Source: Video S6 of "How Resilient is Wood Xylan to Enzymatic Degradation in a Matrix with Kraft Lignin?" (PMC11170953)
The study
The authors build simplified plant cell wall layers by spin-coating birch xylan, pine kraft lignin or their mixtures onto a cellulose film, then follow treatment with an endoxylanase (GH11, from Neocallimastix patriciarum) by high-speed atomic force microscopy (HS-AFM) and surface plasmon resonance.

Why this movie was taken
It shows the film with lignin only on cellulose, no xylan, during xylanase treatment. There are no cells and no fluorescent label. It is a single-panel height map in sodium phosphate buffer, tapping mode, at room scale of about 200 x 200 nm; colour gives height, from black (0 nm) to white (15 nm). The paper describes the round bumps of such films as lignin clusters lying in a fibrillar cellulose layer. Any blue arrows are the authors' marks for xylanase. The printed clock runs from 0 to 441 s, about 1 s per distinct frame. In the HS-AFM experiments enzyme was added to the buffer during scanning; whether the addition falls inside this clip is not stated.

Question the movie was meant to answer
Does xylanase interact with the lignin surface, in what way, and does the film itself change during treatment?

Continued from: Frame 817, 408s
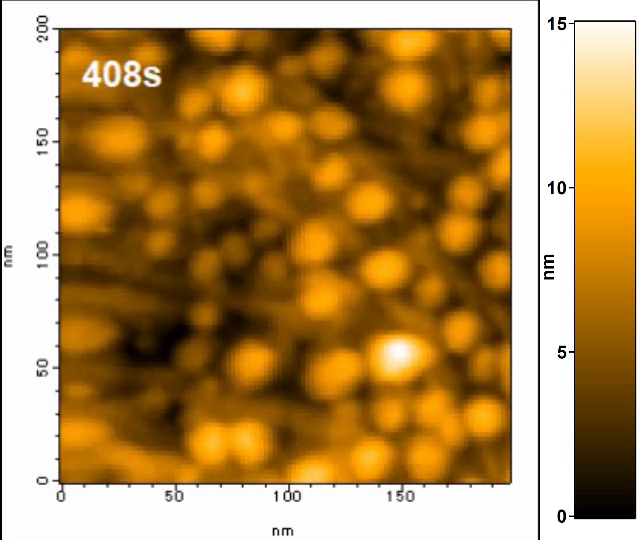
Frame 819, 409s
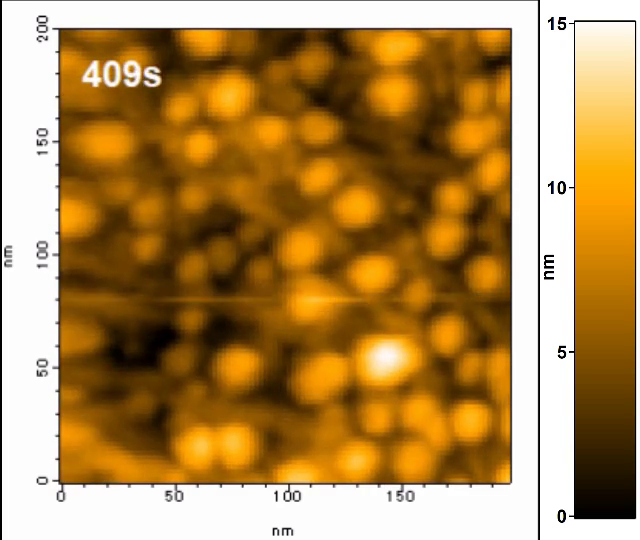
The lignin film most likely did not change in this second. The lignin clusters across most of the field move together, about 6 nm left and 2 nm down, with their spacing kept, so the scan offset is reversing again. Clusters at the right margin come further into view, and those at the left edge are partly cut off without having been lost.

One thin raised line crosses the whole film, brightest over a lignin cluster near the centre and just to its right. A loosely held xylanase or lignin fragment dragged by the tip could leave a short streak, but a single line spanning the field fits a momentary tip disturbance better. The cluster keeps its shape above and below the line, so I would not count this as binding or damage.

The tallest lignin cluster moves with the others and keeps its 15 nm crown, so its unidentified material remains held after about 84 s. Its slightly broader saturated patch is within earlier scan-to-scan variation. No xylanase is marked.

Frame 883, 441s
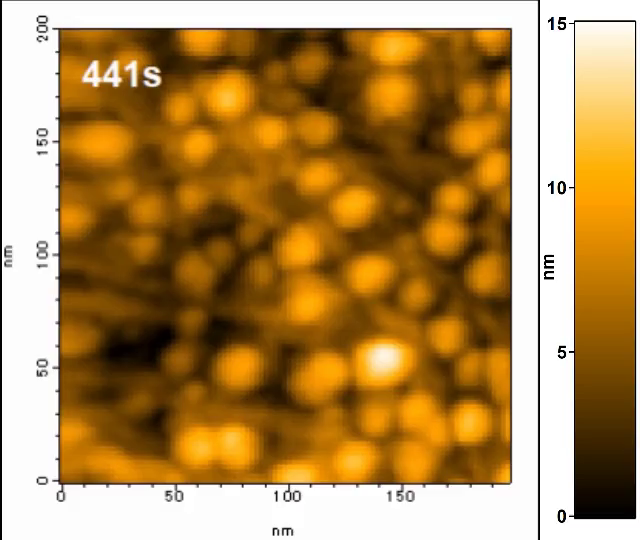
Xylanase is still touching the film to the end, at new places. A marked visitor lands in low ground between clusters in the upper middle of the film at 416 s, about 2 nm high; it dips at 417 s and is gone at 421 s, so it stayed about 5 s. Another is marked for one scan at 434 s, as a bump of about 2.5 nm in low ground between clusters near the right margin.

Two unmarked gains last longer. At 427 s a small lignin cluster above the deepest pit rises by about 2.5 nm on one side within one scan, and it keeps this through 441 s. At 428 s a bump of nearly 2 nm appears about 15 nm from the place vacated at 421 s and also stays. Each is the size of a marked visitor, so one adsorbed GH11 molecule would suffice; shifted lignin is the alternative.

The particle on the deepest pit's floor finally leaves at about 438 s, after roughly 247 s. Its departure in a few scans, with the floor dark again, shows that it was separate and reversibly held.

The tallest cluster keeps its crown near 15 nm, about 116 s after it rose. A cluster at the left margin shrinks, but that strip has misled before. Elsewhere the lignin persists to the end, with no visible degradation.

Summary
Kraft lignin sits as compact clusters in a fibrillar cellulose bed. With no xylan added, a GH11 xylanase has almost nothing to cut, so it should mainly adsorb and let go. The movie fits this. The authors' arrows appear 20 times at 13 places, from 9 s to 434 s. Nearly every mark sits on a bump about 2 to 3 nm high, most of them 7 to 13 nm across, that appears and vanishes within one or two scans. Many stay 1 to 5 s, one in the deepest pit 7 s (51 to 57 s). Two sites are used repeatedly: the gap above a large cluster near that pit (19, 76, 113 to 115, 144 to 161 and 182 to 189 s) and the flank of the central cluster (about 163 to 224, 252 to 255 and 258 to 304 s). Similar unmarked bumps also occur, the longest on the pit floor from 191 to about 437 s. At 325 s the tallest lignin cluster gained at least 2 nm over a broad area and stayed high to 441 s. Whole-field jumps (326, 381, 408 s) and apparent losses at the left margin came from the scan; at 395 to 407 s that margin was a mirror image of its neighbourhood.

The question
The movie answers partly. Xylanase probably does interact with the lignin surface, by local, mostly reversible adsorption that lasts from one second to about a minute at marked sites. In other work GH11 xylanases bind lignin (PMC9107766), and one GH11 core did so while hardly binding cellulose (PMC3577619). Height alone cannot separate enzyme from loose lignin, the clip has no enzyme-free comparison, and unmarked bumps of the same size show that the arrows are a selection. Dwell times may be shortened by the tip, which in other HS-AFM work broke even streptavidin-biotin bonds (PMC7496922).

The film itself is not digested. Away from the left margin, the area standing above 7 nm stays at 26 to 27 per cent from start to end, apart from the distorted scans of 382 to 407 s, and the clusters keep their places. Two qualifications apply. The paired cluster near the lower edge gradually lost a tail of up to about 4 nm on one flank between about 50 and 250 s, which better tip tracking or slow loss of soft lignin could explain. Lasting local gains also occurred, at 202, 291, 325, 427 and 428 s.

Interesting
First, two sites caught most of the marked time: the gap was visited five times and the flank three. Repeated capture within a few nanometres suggests preferred binding spots, perhaps where a small protein touches two surfaces. When the gap emptied at 162 s the flank filled at 163 s, about 20 nm away, so one molecule may have moved. I am confident of the repeats, not of the transfer. Labelled xylanase, and maps of visits at different tip forces and salt levels, would test both.

Second, an unmarked particle about 1.8 nm high sat on the deepest pit's floor for about 247 s and then left. The pit may shelter enzyme from the tip, or this was loose lignin. Comparing pits before and after enzyme addition, and on bare cellulose, would help.

Third, the gain on the tallest cluster at 325 s has at least six times the volume of a typical marked visitor, and the one at 291 s at least twice. One xylanase cannot explain the first, and probably not the second; lignin dragged or turned by the tip is likelier, since a streak preceded the 291 s gain. Enzyme-free scans at the same force would show whether lignin does this alone.

